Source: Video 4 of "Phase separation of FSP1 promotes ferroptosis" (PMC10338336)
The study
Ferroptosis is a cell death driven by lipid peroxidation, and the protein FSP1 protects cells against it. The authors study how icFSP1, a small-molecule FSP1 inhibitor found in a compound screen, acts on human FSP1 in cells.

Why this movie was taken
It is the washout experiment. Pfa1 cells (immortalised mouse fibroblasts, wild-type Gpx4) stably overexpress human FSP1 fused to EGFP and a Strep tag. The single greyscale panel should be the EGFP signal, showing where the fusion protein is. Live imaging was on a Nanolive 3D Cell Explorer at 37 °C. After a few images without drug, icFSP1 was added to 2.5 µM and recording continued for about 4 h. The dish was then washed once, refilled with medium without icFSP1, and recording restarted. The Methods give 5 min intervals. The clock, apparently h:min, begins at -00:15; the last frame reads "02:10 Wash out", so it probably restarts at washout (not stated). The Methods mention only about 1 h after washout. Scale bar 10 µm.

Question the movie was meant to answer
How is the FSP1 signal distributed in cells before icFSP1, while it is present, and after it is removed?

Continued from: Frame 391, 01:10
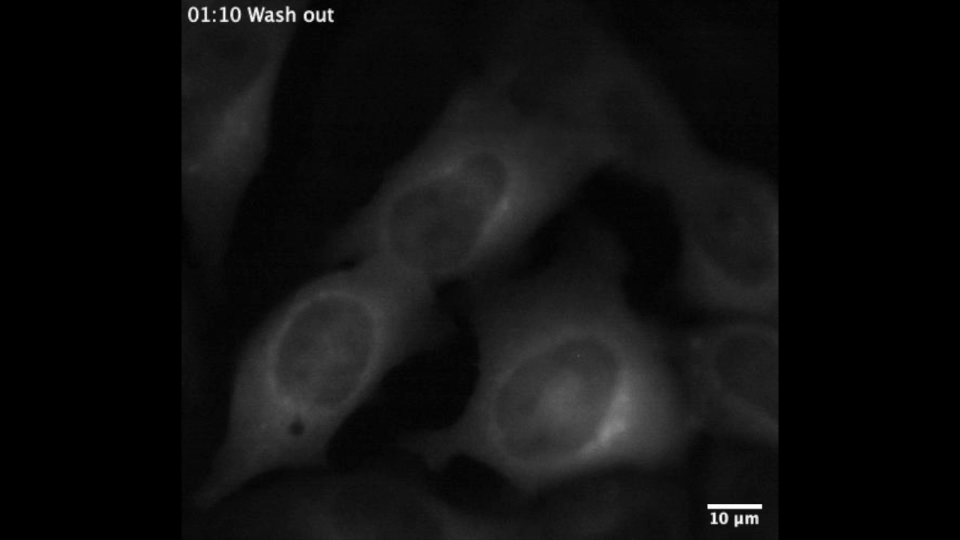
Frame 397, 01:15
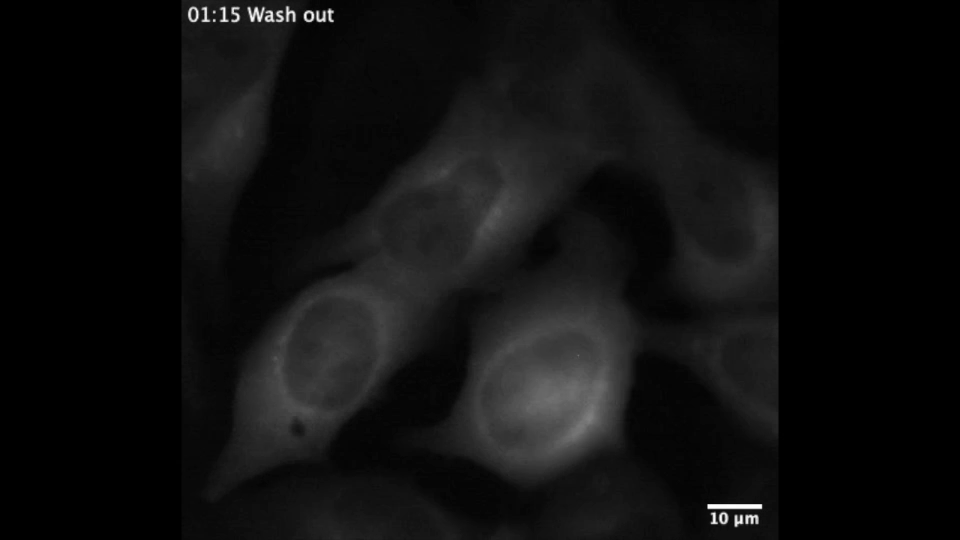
FSP1 stays dispersed while the partner cell contracts, so its signal now shifts with cell shape rather than with condensation. The partner withdraws the broad margin on the side facing the right-hand neighbour by about 10 µm in five minutes, and its nucleus moves the opposite way. Actomyosin contraction and loss of adhesion probably drive this fast retraction. The perinuclear patch narrows into a dimmer crescent against the nucleus while the glow over the nucleus brightens and widens, as expected if FSP1-bearing cytoplasm and membranes pile up above or below it. Entry of FSP1 into the nucleus is less likely, because the nuclear periphery stays darker.

The right-hand neighbour keeps a tapered process reaching the partner, perhaps an older contact exposed by the retraction.

The upper cell's band looks beaded again, and faint specks reappear beside the left cell's nucleus, so the smoothing at 01:10 was probably partly focus. None grows into a large body, and no cell ruptures.

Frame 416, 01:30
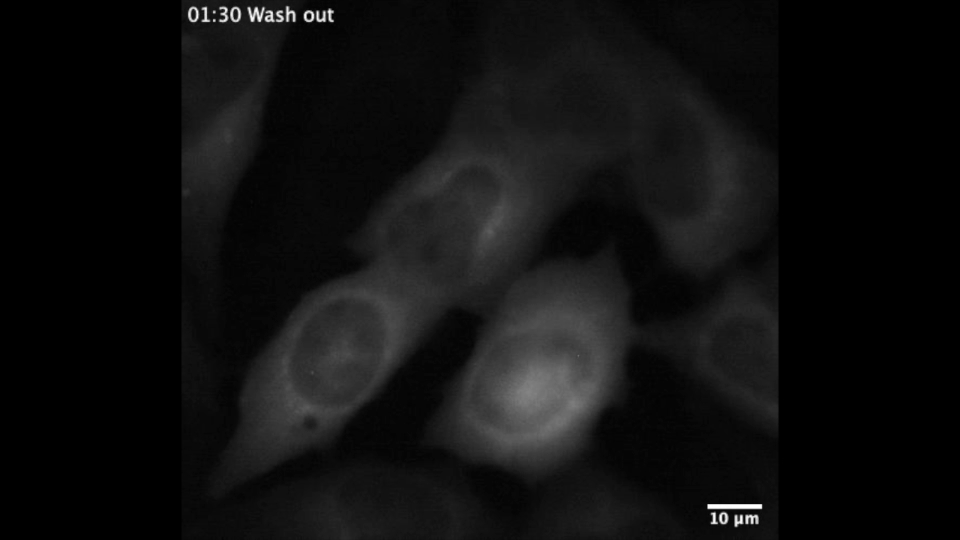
FSP1 stays dispersed without icFSP1 while the partner cell keeps gathering its contents around the nucleus. By 01:20 its perinuclear crescent dims and the soft glow over the nucleus becomes more concentrated, then persists. FSP1-bearing membranes, perhaps Golgi or ER, are probably being packed above or below the nucleus as the cell thickens. A defocused cluster cannot be excluded, but there is no return of discrete puncta around it.

The partner's thin lower process shortens into a broader margin. Its upper lobe first brightens, then draws back between 01:25 and 01:30, leaving a pointed remnant, as expected when contraction outpaces release of adhesion. A visible nuclear rim argues against mitotic envelope breakdown so far, and the cell does not rupture.

The upper cell withdraws its long side process, while the dim cell beyond it shifts its nucleus by roughly 10 µm, so motility is widespread. The upper cell's perinuclear streak persists, favouring stable membrane over a dissolving remnant.

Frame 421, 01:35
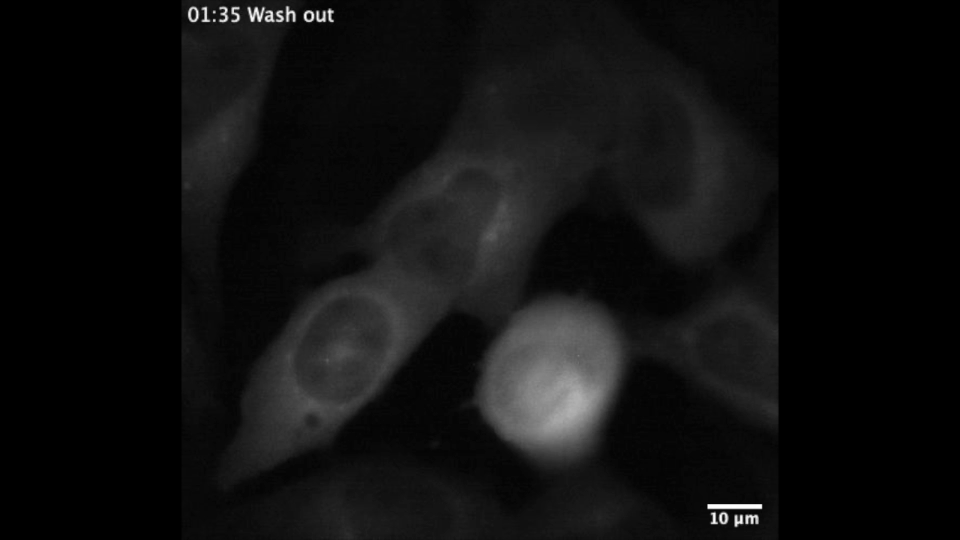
The partner cell rounds up within five minutes, completing the contraction that began around 01:15. It pulls in its pointed upper remnant and lower margin and becomes a compact ovoid about 30 µm long, leaving short spikes at its edge that are probably retraction fibres still gripping the substrate. FSP1-EGFP brightens throughout the cell, as expected when the same protein is packed into a smaller, thicker body; new synthesis would be unlikely to do this so fast.

Mitotic rounding, driven by cortical actomyosin and loss of adhesion, is now a leading explanation, making ordinary motility less likely for the earlier retraction. The nuclear rim is much harder to see, but added thickness could hide it, so envelope breakdown is unproven. Detachment or early death could look similar, though the cell keeps its signal and shows no blebs or rupture.

A broad bright patch persists on one side without discrete bodies, and neighbouring cells keep FSP1 dispersed, so condensation has not returned.

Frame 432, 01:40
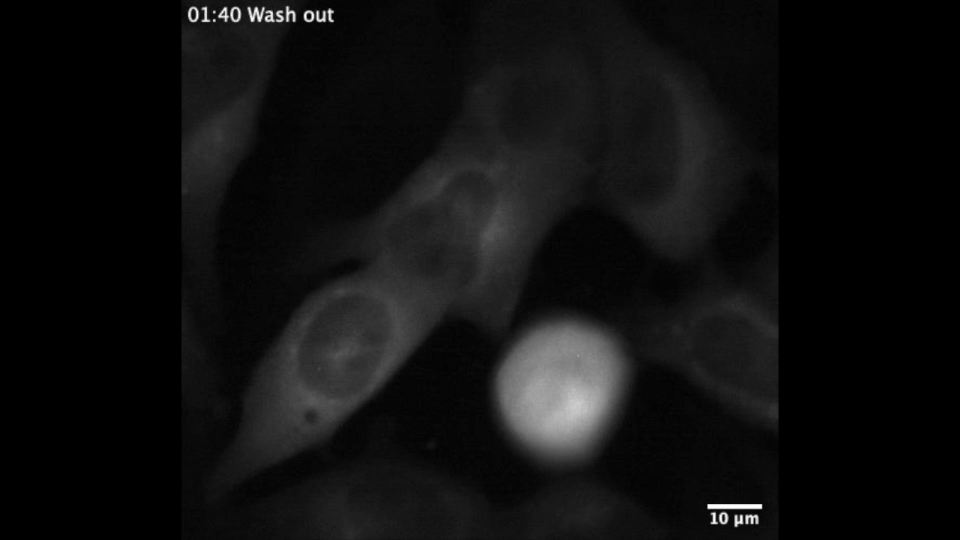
The partner cell completes its rounding, going from an ovoid to a nearly spherical body about 25-27 µm across and losing its visible edge spikes. FSP1-EGFP becomes brighter and more even as the same protein is packed into a thicker cell, and the softer margin suggests much of the cell now stands above the focal plane. The nuclear outline can no longer be traced. Nuclear envelope breakdown would let FSP1 mix through the former nuclear space, but signal from above and below the nucleus would also hide it. A smooth, bleb-free outline and retained signal favour mitotic rounding over apoptosis or rupture, though simple detachment remains possible and no chromosome plate is evident.

The bright patch softens into a broad glow, probably compacted membranes, with no return of condensates; the tiny speck holds its place as the cell shifts, so it is probably a camera defect.

The upper cell extends a pointed margin toward the space the partner vacated, while its perinuclear streak softens. The left cell keeps its nuclear rim and dispersed FSP1.

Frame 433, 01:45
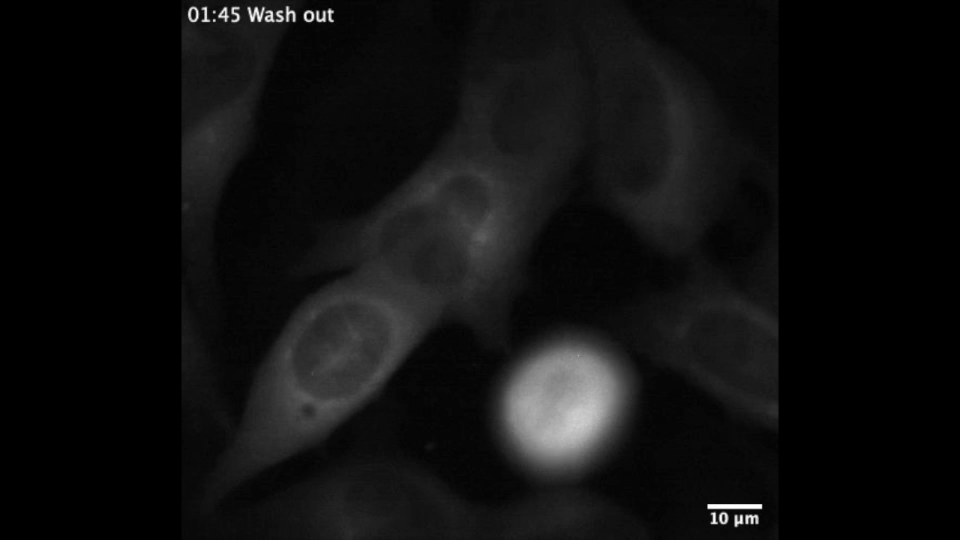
The partner cell holds its rounded state, becoming slightly more compact and brighter as FSP1-EGFP is packed into a thicker body. Its softer halo suggests it has risen further above the focal plane. The bright glow spreads into a broad band along one side, leaving a faint, elongated darker zone through the middle. Condensed chromosomes excluding FSP1 could produce this in mitosis, but an intact nucleus blurred by overlying cytoplasm would look similar, and no plate is resolved. The smooth margin and retained signal still argue against rupture. The cell shifts about 3 µm while its tiny speck stays put, again fitting a camera defect.

In the left cell, branching lines across the nucleus sharpen along with the nuclear rim. They probably mark FSP1 on nuclear-envelope folds or ER above or below the nucleus; better focus may have revealed them. The upper cell's pointed margin thins and its perinuclear streak shortens, but FSP1 remains dispersed, with no large condensates re-forming.

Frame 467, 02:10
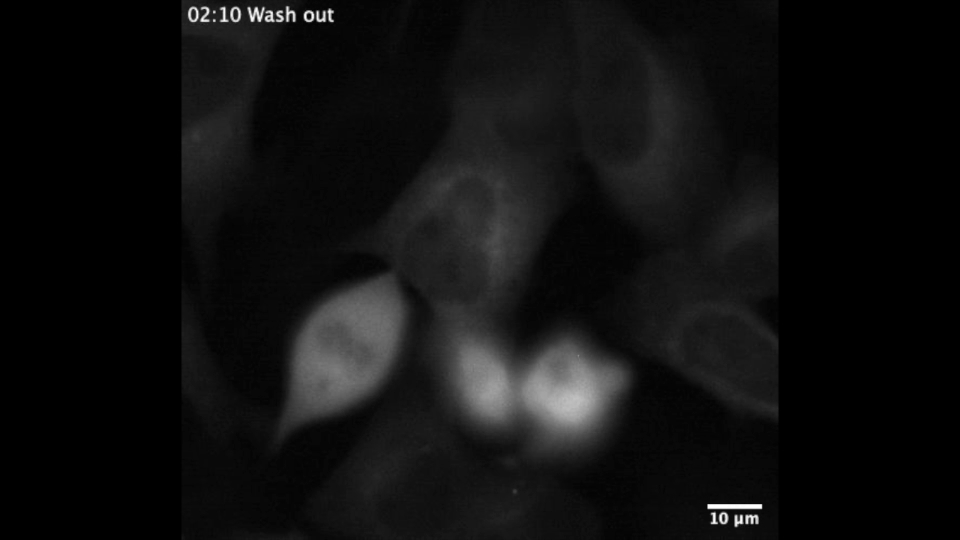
The partner cell divides, which confirms mitotic rounding and makes detachment or early death unlikely. The darker zone across it persists until about 02:00, as expected of chromosomes that exclude FSP1. It is still nearly round at 02:05, when it has lengthened only slightly along the coming division axis, and by 02:10 a cleft separates two bright daughters spanning about 33 µm. An actomyosin ring constricting after chromosome segregation would do this within one five-minute step. One daughter keeps a small dark zone, probably chromosomes or a re-forming nucleus, and bulges on its outer side, perhaps blebbing as cortical tension changes. Whether a bridge still joins them is unresolved.

The left cell now appears to enter mitosis. It shortens its tapered ends and brightens as it thickens, and its nuclear rim and lines, still visible at 01:55, are lost by 02:00. FSP1 then fills most of the former nuclear space, leaving a dark central patch by 02:10: probably envelope breakdown, with chromosomes excluding FSP1. The earlier lines may therefore have been prophase envelope folds.

Both cells carried condensates under icFSP1, yet FSP1 stays dispersed after washout and the partner can still divide.

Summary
FSP1 normally regenerates reduced quinones on membranes, limiting lipid peroxidation. In these fibroblasts, FSP1-EGFP starts diffuse through the cytoplasm (-00:15 to 00:00). Within about 5 minutes of icFSP1 it gathers into puncta, and the surrounding haze then dims with little change in total signal, so existing protein probably relocates. Puncta then collect around nuclei, and from 00:35 to 04:10 become fewer and larger. Some bodies merge and slowly round up; others stay lobed or separate again (about 02:40, and 03:20 to 03:50), as expected of viscous material pulled by intracellular forces. Cells differ in timing: a right-hand neighbour forms bodies only from about 01:30 and a far-left one forms no large bodies, although both were about as bright as the responding upper cell when the drug arrived.

By 00:15 after washout the large bodies are gone and diffuse signal is brighter, though below its pre-drug level in the central pair, pointing to release rather than degradation, with some bleaching. FSP1 stays dispersed and faintly outlines nuclei and perinuclear membranes. The partner cell rounds at 01:35 to 01:45 and divides by 02:10, while the left cell appears to enter mitosis. No cell visibly ruptures, perhaps because GPX4 is intact.

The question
FSP1 is diffuse before icFSP1 (-00:15), concentrated in bright, mostly perinuclear bodies over a residual diffuse pool during treatment (00:05 to 04:10; see 02:05 and 04:10), and diffuse again after removal (00:15 to 02:10; see 01:30). The movie answers the distribution question clearly: relocalisation is reversible.

It answers the mechanism only partly. Reversal and some fusion favour condensates over irreversible aggregates, but membrane-tethered clusters remain possible. Dissolution itself was not recorded, the washout clock's zero is assumed, and cell identities across the gap are inferred from position and shape. The study's other movies keep cells in icFSP1 for nearly 6 and 8 h with large bodies intact, so time alone does not explain the dispersal. A sham wash that keeps the drug is missing, and FSP1 activity and lipid peroxidation are not shown.

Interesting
1. Condensates hug one side of the nucleus, and soft perinuclear signal persists there after washout. Golgi, ER or centrosome-directed transport may position them. The location is clear; the cause is a guess. Image organelle and centrosome markers, depolymerise microtubules, and test an FSP1 mutant lacking myristoylation.

2. Condensates merge, keep lobes and sometimes separate over tens of minutes, yet disperse after washout. In the study's companion photobleaching movies, bleached bodies regain about half their signal after 2 h of drug and almost none after 4 h, so they probably harden while remaining drug-dependent. Confidence is moderate: few bodies were bleached, those at 4 h lay in a thin process with little FSP1 to resupply them, and touching bodies can look fused. Record the washout itself at short intervals after 1, 2 and 4 h of drug, and add fast 3D imaging with actin or microtubule inhibitors.

3. One formerly condensate-bearing cell divides and another appears to enter mitosis after washout. Condensation is therefore compatible with later division, or icFSP1 may delay mitosis and washout release it. The division is certain; any link to the drug is weak with two cells. Count mitoses with a chromatin marker under vehicle, continuous icFSP1 and washout, following daughters for survival.

